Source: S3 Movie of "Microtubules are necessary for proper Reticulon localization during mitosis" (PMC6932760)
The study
The authors film the endoplasmic reticulum (ER) in living early Drosophila embryos, where many nuclei share one cytoplasm and divide in near synchrony at the cortex (cycles 10-13). They inject small-molecule inhibitors of the cytoskeleton, mitotic kinases or motor proteins and examine the distribution of the ER-shaping protein Reticulon-like 1 (Rtnl1).

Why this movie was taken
It is part of the dynein test. A transgenic embryo carries Rtnl1-GFP (green, a marker of tubular ER, tagged at its own gene) and the histone marker His2Av-RFP (H2-RFP; red, chromosomes). It was injected with 100 μM ciliobrevin D, an inhibitor of the minus-end directed microtubule motor cytoplasmic dynein, before mitosis of cycle 11 according to the caption (a related figure legend says before cycle 10, imaged at cycle 11). Single two-colour panel; one frame every 30 s. The caption mentions a min:sec clock, but none is visible in the first or last frame; no scale is given.

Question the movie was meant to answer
When dynein is inhibited, where is Rtnl1-GFP found over time relative to the nuclei and the mitotic spindle and its poles?

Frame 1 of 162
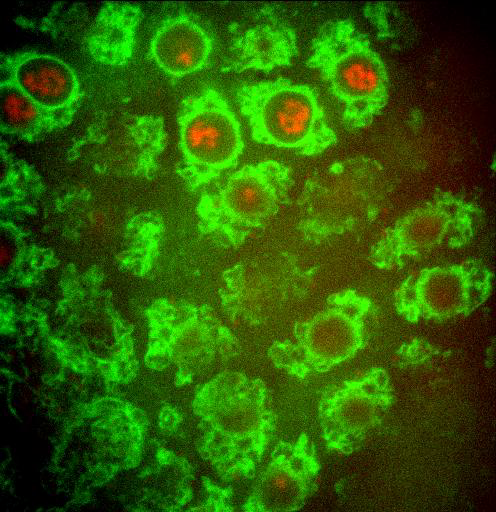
The embryo is a syncytium: its nuclei share one cytoplasm and divide nearly together, each served by its own territory of ER continuous with the nuclear envelope. Rtnl1 favours curved, tubular ER. In untreated embryos, centrosomes organise microtubules on opposite sides of each nucleus, and ER gathers around the spindle poles as mitosis begins. Dynein, which walks toward microtubule minus ends at the centrosomes, could carry or anchor that ER, and also helps hold centrosomes to nuclei. Ciliobrevin D tests whether Rtnl1 placement needs this motor.

The clearest nuclei appear to be in late interphase or early prophase. A continuous Rtnl1-GFP rim encloses each, and His2Av-RFP forms clumps confined to part of a large, round nucleus, suggesting chromatin is condensing before envelope breakdown. Outside the rim, Rtnl1 ER is already uneven: several nuclei carry dense, looped tufts on opposite sides, probably near the centrosomes, though these are unlabelled. So some polarised ER persists or formed before inhibition took full effect.

Spacing is irregular, two nuclei touch, and some ER islands show no nucleus. Dynein loss could disturb spacing this way, but injection damage or nuclei lying at different depths could too, and there is no pre-injection view.

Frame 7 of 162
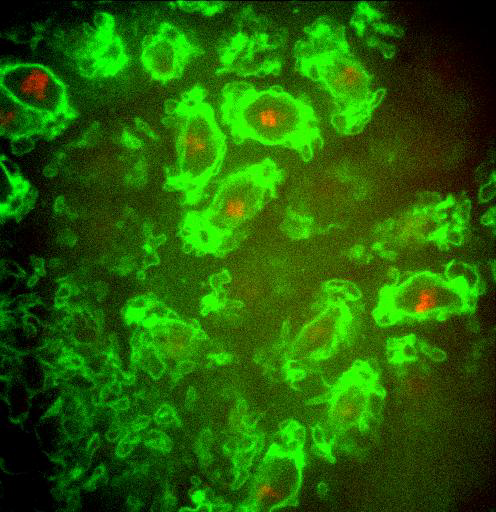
The nuclei move from prophase into an early spindle stage, and Rtnl1 ER still becomes bipolar in the presence of ciliobrevin. His2Av chromatin first tightens into a small central mass while the envelopes stay round. Envelopes then indent and, over the last minute or so, stretch into lens shapes. Fly syncytial mitosis is semi-closed: the envelope opens mainly near the poles and membranes keep wrapping the spindle. That probably explains the continuous Rtnl1 casing here, with microtubules, unlabelled, driving the elongation. In one right-hand nucleus, chromatin lies roughly across the long axis, hinting at alignment.

Rtnl1 thickens along the casing and especially at its tips, where one tip surrounds a small dark hole, probably a centrosome. Thus dynein may be dispensable for this accumulation, or inhibition may be partial.

Elsewhere, ER islands without visible nuclei coarsen from fine tangles into scattered loops and closed profiles. This could be mitotic ER remodelling, lost anchoring or injection damage.

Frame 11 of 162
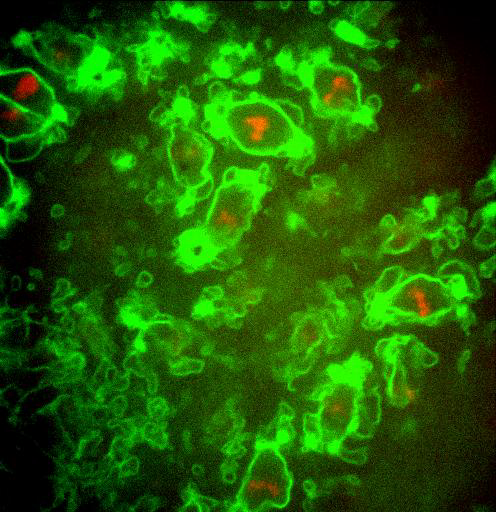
The spindles progress unevenly toward metaphase, while Rtnl1 ER concentrates further at their presumed poles despite ciliobrevin. In the right-hand nucleus, His2Av chromatin spreads into a bar across the long axis, strengthening the earlier hint of alignment. The lowest nucleus also forms a bar, but the large upper one holds a three-lobed mass. Its chromosomes may be congressing slowly, or its plate may be tilted.

Over these two minutes, Rtnl1 along several spindle flanks narrows to a sharper rim as the tips become denser. ER around the dark hole packs into a compact, smooth ring. Membrane is probably gathering along astral microtubules, so either full dynein activity is unnecessary or enough remains. Large loops still surround several poles, so clustering is incomplete.

Some ER islands without visible chromatin also condense into bright foci, one around a dark centre. These could be free centrosomes, as expected if dynein loss detached them, or poles of spindles lying out of focus.

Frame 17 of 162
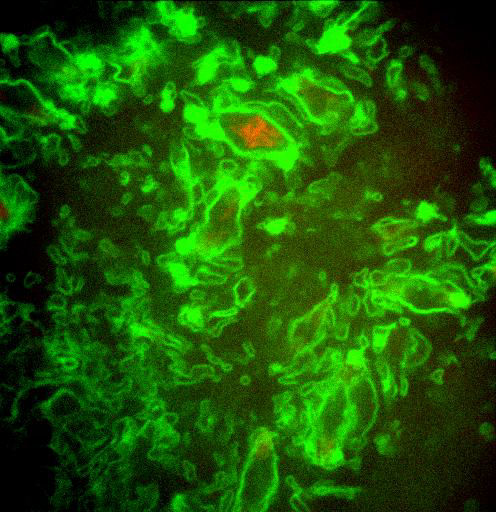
The spindles leave metaphase one after another, and Rtnl1 ER stays polarised but less tightly gathered. In the lowest spindle, the His2Av bar gives way to a streak along the spindle axis about halfway through the interval, then to signal near one tip, as in anaphase. The right-hand plate blurs and fades soon afterward. The large upper mass holds together until the last 30 s, then spreads toward both poles. Its lobes had earlier drawn into a rough bar, so slow congression or tilt remains possible, and it still enters anaphase. Adjacent spindles thus differ by only a few frames. The study's uninjected embryo staggers its anaphases by a similar number of frames, so a normal mitotic wave is enough to explain this and no drug effect is needed.

The Rtnl1 casing narrows and lengthens, probably as microtubules elongate the spindle. Dense caps persist on the upper spindle, but the ring around the dark hole breaks into separate clumps and one right-hand pole loosens. Surrounding loops flatten into layered profiles, often parallel to spindles. Falling Cdk1 activity may be releasing ER; weakened anchoring without dynein or focus shifts could contribute.

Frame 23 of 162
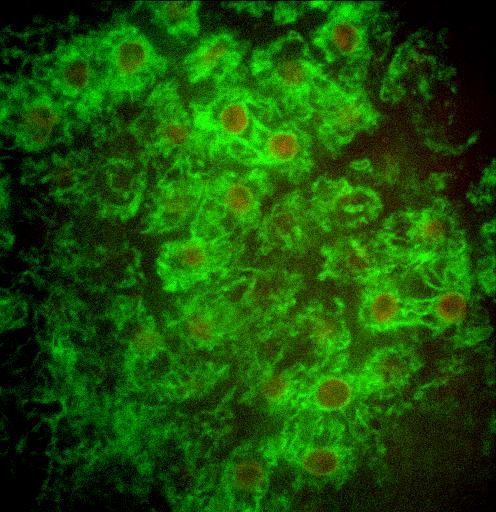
The syncytium exits mitosis, and Rtnl1 ER returns from dense polar clumps to broad, fine networks around daughter nuclei within three minutes. In the large upper spindle, the late-segregating His2Av chromatin splits into two masses in the first 30 s. These compact, then round up and swell slightly inside new Rtnl1-lined rims, consistent with envelope reassembly. Falling Cdk1 activity probably drives this conversion; it proceeds despite ciliobrevin.

ER strands still bridge the upper and right-hand daughter pairs, probably following remnants of the spindle midzone. The upper daughters stop separating early and stay closer together than the right-hand pair, perhaps because reduced dynein pulling limited spindle elongation, although tilt could shorten their apparent distance.

Many ER islands that seemed empty now contain nuclei, so the bright foci were more likely poles of out-of-focus spindles than free centrosomes. A few islands without clear chromatin also loosen, suggesting that cytoplasmic cell-cycle signals remodel ER without a nearby nucleus.

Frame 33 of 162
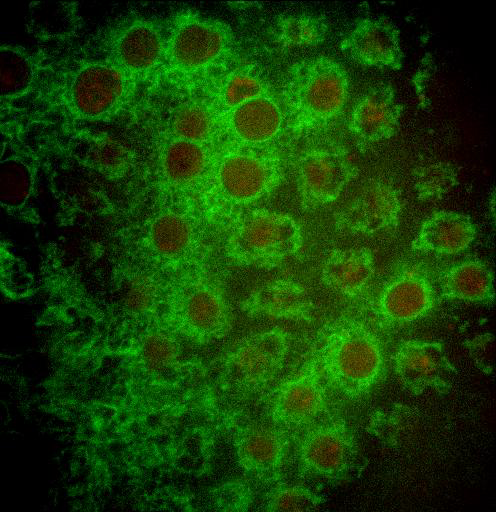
The syncytium settles into interphase: daughter nuclei swell and Rtnl1 ER spreads into a fine network between them. Within about a minute and a half the midzone ER strands disappear, probably as the last spindle microtubules disassemble. His2Av becomes paler and more even as chromatin decondenses and nuclear import expands the nuclei. Rtnl1 now forms thin envelope rims without dense polar caps, so its polar gathering was mitotic and reversible despite ciliobrevin.

Recovery is uneven. Some nuclei become large and round, while toward the right smaller nuclear profiles sit in separate, scalloped ER shells. Dark pockets beside several may be centrosomes, but these could also be shallow sections through nuclei on a curved cortex.

Nuclei and their ER drift together by about one and a half nuclear diameters, mostly rightward, reversing a slower leftward drift during mitosis. Uninjected embryos show a similar collective 'breathing' of nuclei after metaphase and anaphase onset (PMC3813724), so this is probably normal mechanics rather than a dynein effect. The upper daughters travel together without separating further. Nearby, a wedge-shaped nucleus comes into view pressed against a large, swelling one. Weakened dynein-dependent spacing could allow such contact, but crowding or injection damage could too.

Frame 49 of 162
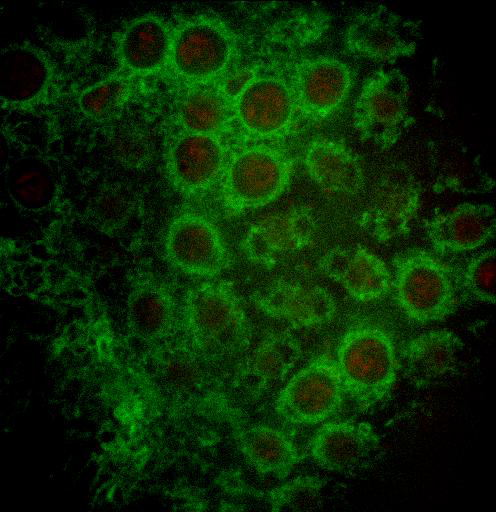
The syncytium passes through interphase and is probably entering the next prophase. Nuclei keep swelling as import continues, and from about the middle of the interval His2Av turns steadily from even to patchy in several large nuclei, suggesting that chromatin is condensing. At the stated 30 s per frame this starts about 11 minutes after anaphase, which would be slow for these early cycles. The frame interval is doubtful, though: the study's uninjected embryo carries a clock of 10 s per frame under the same caption, and it takes more frames than this to reach patchy chromatin. A drug-induced delay is therefore not established.

Rtnl1 ER draws into thicker collars around nuclei, with few dense caps yet. Beside some shallowly sectioned nuclei, ER loops surround dark pockets on opposite sides, probably separated centrosomes, so bipolar ER may be re-forming despite ciliobrevin.

Not all nuclei keep pace. Midway through, one large round nucleus at the upper left gives way within about two minutes to a small, angular profile. It may have collapsed or sunk from the cortex, as damaged nuclei can. The wedge-shaped nucleus also shrinks and dims beside its swelling neighbour. At the lower left, Rtnl1 ER coarsens into clumps without clear nuclei, consistent with local damage.

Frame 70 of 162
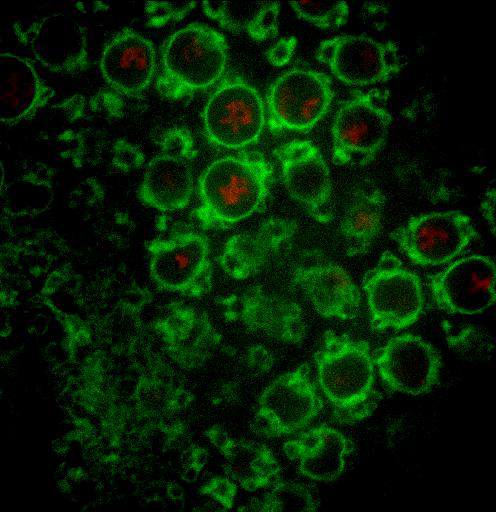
The syncytium passes through a second prophase, and Rtnl1 ER again becomes bipolar despite ciliobrevin. For about five minutes the His2Av chromatin only grows patchier; it then contracts quickly into lobed masses inside large nuclei whose envelopes remain mostly round. Several lower nuclei lose nearly all visible His2Av, probably because their condensed chromatin lies outside this optical section.

As chromatin contracts, the fine internuclear ER clears and Rtnl1 concentrates in sharp rims and bright tufts, often on opposite sides of a nucleus. Rising Cdk1 activity probably drives both changes. The tufts enclose dark pockets, strengthening the idea that ER gathers around separated centrosomes. Their looped shape suggests gathering without full compaction, which may follow later. Residual dynein activity remains possible. At the end a few envelopes dent beside these tufts, perhaps from astral microtubules pushing.

Isolated ER rings could mark free centrosomes or poles of deeper nuclei. The wedge-shaped nucleus and the angular one disappear from view early, while ER at lower left stays tangled and unpolarised.

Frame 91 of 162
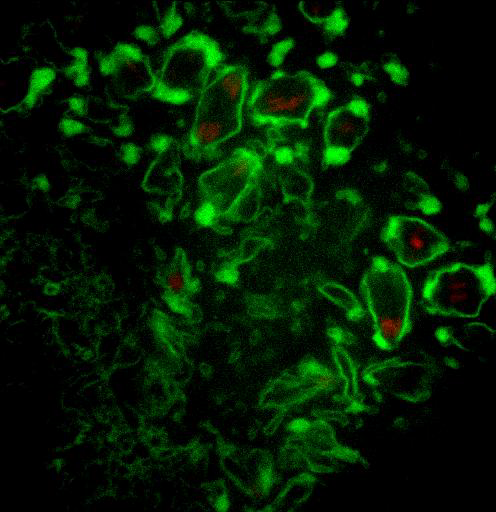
The syncytium passes from prophase through metaphase into anaphase, and the loose ER tufts mature into compact polar caps despite ciliobrevin. Over the first three to four minutes the envelopes lose their roundness and become angular at the tufts, probably as spindle and astral microtubules push on them. The dark pockets then fill in as Rtnl1 becomes dense beside opposite corners, while the fine ER between nuclei clears. This supports delayed compaction and shows that polar enrichment recurs in a second mitosis, although residual dynein activity remains possible.

His2Av chromatin gathers into rough, lobed bars for about four minutes. Lower spindles then stretch first, their casings narrowing into parallel strands, so anaphase again sweeps through the field as a wave. In the last minute the upper central spindle lengthens and its chromosomes split toward both poles, while its right-hand neighbour's bar re-forms along the pole axis, as in early anaphase. In the right-hand group one chromatin mass has reached a pole and another has separated into two parallel plates, while a third is still compact. Polar caps persist on several spindles but thin on the upper central one, consistent with release at mitotic exit.

Isolated dense caps at upper left could mark free centrosomes or out-of-focus poles; attached membrane strands favour the latter for some. ER at lower left still forms no caps, suggesting local damage or absent centrosomes.

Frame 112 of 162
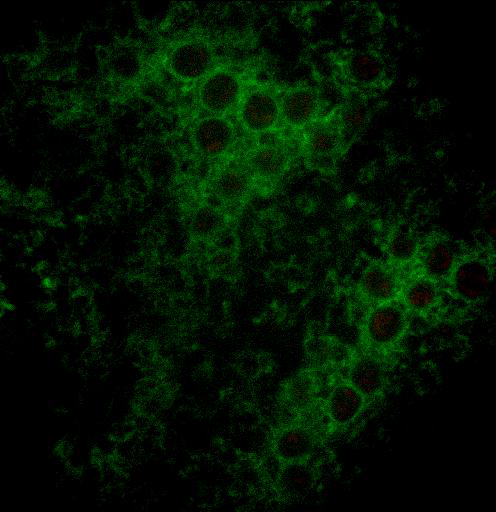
The syncytium completes its second observed mitosis, and Rtnl1 ER again leaves the poles for interphase networks, so both gathering and release are cell-cycle-linked despite ciliobrevin. In the upper group, caps loosen into fibrous sheaths within two minutes while His2Av compacts into round daughter nuclei. Right-hand spindles keep their casings longer but reach the network stage by about five to seven minutes. Nuclei then swell inside thin Rtnl1 rims and His2Av dims as chromatin decondenses, with little change in the last minutes beyond general fading, possibly bleaching.

Two upper sister pairs separate, then draw back together by roughly a third. Some recoil is known in normal embryos, but weak dynein-dependent spacing could exaggerate it. Nuclei end crowded in two clusters around a largely nucleus-free zone, perhaps reflecting earlier losses or injection damage.

Some isolated caps at upper left and right give way to ER around faint nuclei, favouring out-of-focus spindle poles over free centrosomes there. Lower-left ER stays patchy without clear nuclei.

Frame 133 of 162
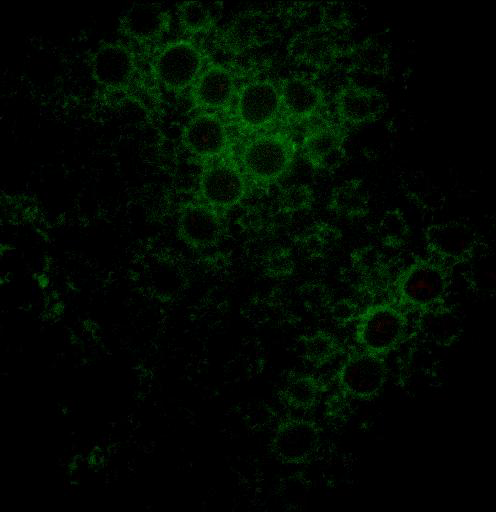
The syncytium remains in interphase, and Rtnl1 ER is seen increasingly as collars around individual nuclei rather than as a broad shared network. Over about ten minutes several nuclei in the upper cluster keep swelling, probably through nuclear import, and the smaller profiles at its lower edge become large and round; some may also be moving into the optical section. ER between nuclei seems to thin faster than the perinuclear rims, but the whole signal is fading and dim ER drops below the display floor first, so real withdrawal cannot be separated from bleaching. No paired polar caps form, which fits polar gathering being tied to mitosis.

About 42 frames have passed since anaphase (21 minutes at the stated rate). After the previous anaphase this embryo took about 50 frames to form clear bipolar tufts, so this interphase is not yet unusually long. His2Av is very dim; in a few nuclei only one or two compact spots remain above the floor, which could be condensing chromatin or just its brightest part.

In the right-hand group, two nuclei disappear early, and another narrows to a wedge against a swelling neighbour and then shrinks away. This resembles the earlier losses, probably nuclei collapsing or sinking from the cortex.

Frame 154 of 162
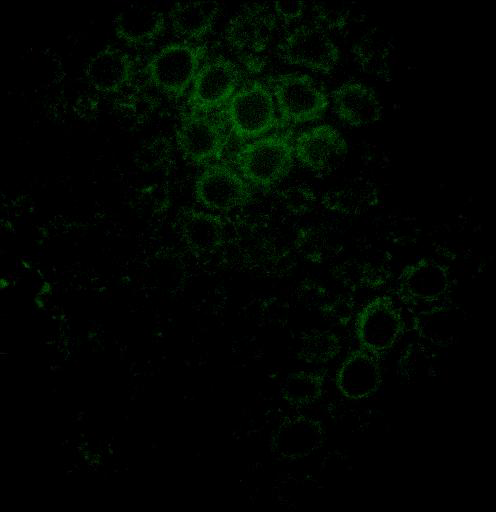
The syncytium stays in interphase or drifts toward a late, unconfirmed prophase, and Rtnl1 ER appears as separate territories, one per nucleus. Over about ten minutes the shared ER between upper-cluster nuclei dims and the collars remain, until narrow ER-poor clefts separate several neighbours by the end. This could be early mitotic ER withdrawal, or membrane furrows growing between nuclei as in normal late-syncytial embryos; no plasma-membrane marker distinguishes them. Fading also removes the dimmest ER first, so the gaps may look deeper than they are.

No paired polar caps appear, so Rtnl1 placement remains perinuclear. About 63 frames have now passed since anaphase (31 minutes at the stated rate). This embryo formed caps by this point in its previous cycle, so the cycle is longer now; but each syncytial interphase normally lengthens, and in the study's uninjected embryo the last one reaches prophase only after about 80 frames. A stall is not shown. His2Av lingers as a compact spot in one or two right-hand nuclei and then becomes undetectable, so chromatin state cannot be judged.

Several envelopes lose roundness, becoming oval or slightly angular, possibly under cytoskeletal forces or crowding. At the cluster's right edge, one nuclear profile narrows and becomes lopsided within thick ER, while the lowest nucleus fades; both may be sinking or tilting out of the section.

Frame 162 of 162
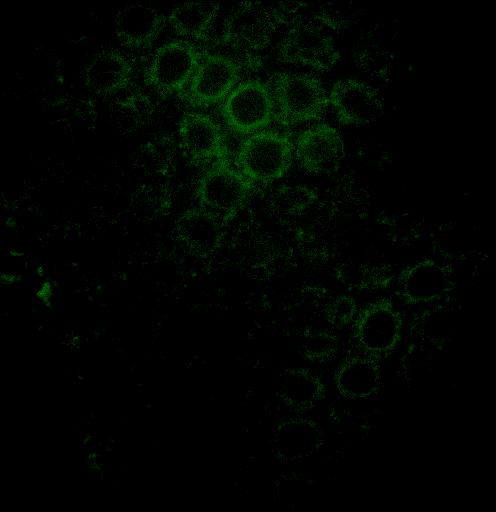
The syncytium remains in an interphase-like state, and Rtnl1 ER stays in collars around single nuclei. Over these four minutes no paired polar caps form and no envelope breaks down. The central nuclei in the upper cluster look as round as before or rounder, and the ER-poor clefts between neighbours do not deepen; the one beside the most central nucleus becomes less distinct. This weakens the earlier suggestions of prophase ER withdrawal or steadily growing furrows. The movie ends about 71 frames after the second anaphase, roughly as long as one whole cycle took before. Because the study's uninjected embryo lengthens its last syncytial cycle by about half, to some 100 frames, the absence of a third mitosis does not show delay or arrest. Drug, injection or light damage could still contribute, and His2Av is undetectable.

A small ER ring appears beside a large nucleus in the right-hand group, perhaps a nucleus cut near its edge. At the left, stray ER condenses into a clump without a nucleus, consistent with damage.

Overall, Rtnl1 gathered at presumed spindle poles in two mitoses and dispersed after each. Full dynein activity therefore seems unnecessary, but the extent of inhibition is unknown.

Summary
In this syncytial embryo, nuclei share one cytoplasm, and Rtnl1 ER follows the cell cycle around them. Times below use the stated 30 s per frame. They may be too long: the study's uninjected and colchicine movies carry clocks of 10 s per frame under the same caption. At 0 min, ER rims and loose bipolar tufts surround nuclei that appear to be entering prophase. By 3–5 min the envelopes stretch into spindle-shaped casings and Rtnl1 packs at their tips, probably along astral microtubules. Chromosomes separate at about 6.5–8.5 min, and by 11 min Rtnl1 has spread into networks around the daughter nuclei. Falling Cdk1 activity probably drives this release.

After interphase, tufts re-form by about 34 min, mature into compact caps and persist on several spindles at the second anaphase, about 43–45 min. Rtnl1 is back in networks by about 50–55 min and is later seen mainly as perinuclear collars, partly because fading hides the dim ER between nuclei. About 74 frames separate the two anaphases, close to the 59 and 69 frames of successive cycles in the uninjected embryo. No third mitosis occurs in the last 71 frames, but the uninjected embryo's last syncytial cycle takes about 100, so neither slowing nor arrest is shown. Some nuclei disappear along the way, and the lower-left ER never becomes polarised.

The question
After ciliobrevin, Rtnl1-GFP lies around nuclei in interphase, in tufts on opposite sides in prophase, and along the spindle casing with dense caps at the presumed poles in mitosis. It disperses after anaphase (frames 7–23) and repeats the cycle (frames 70–112). Frames 11 and 83–88 show the caps best; frames 49 and 112 show the interphase state.

The movie answers where Rtnl1 goes clearly, but whether dynein is needed only partly. The uninjected embryo shows the same sequence of rims, polar caps and interphase network, so full dynein activity seems unnecessary for polar gathering. Its caps, however, are feathery and sit in a fine continuous network, whereas here they are dense clumps among coarse loops. Poles are unlabelled, and there is no vehicle injection, pre-injection view or measure of inhibition. A modest reduction could be missed. Other work disagrees: disrupting dynein adaptors lowered ER at embryonic spindle poles by about 30–40% (PMC10690056), while in fly spermatocytes dynein loss left mitotic ER gathering intact (PMC6713755).

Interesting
1. Mitotic ER away from the poles becomes closed loops and layered profiles, many parallel to spindles (frame 17). These could be sheets seen edge-on, or membrane that failed to reach the poles. The uninjected embryo has far fewer such coarse shapes in its first two mitoses, though focal depth and magnification may differ. The shapes are clear, their cause is not. Test with vehicle-injected embryos, a luminal ER marker, photobleaching and electron microscopy.

2. Some ER islands without visible chromatin loosen at mitotic exit (frames 17–23). Cytoplasmic cell-cycle signals may remodel ER without a nearby nucleus. Confidence is low, because several "empty" islands later showed nuclei. Test with z-stacks and a centrosome marker, or in embryos where centrosomes divide without nuclei.

3. Some nuclei touch, shrink to wedges or vanish, and two sister pairs lose over a third of their separation after the second anaphase (frames 49, 91–133). Reduced dynein could weaken spacing and cortical anchoring. I am fairly sure of the events but unsure of the cause, since injury or sinking could explain the losses. Test by tracking nuclei and centrosomes in 3D across drug doses, with vehicle controls and dynein mutants.

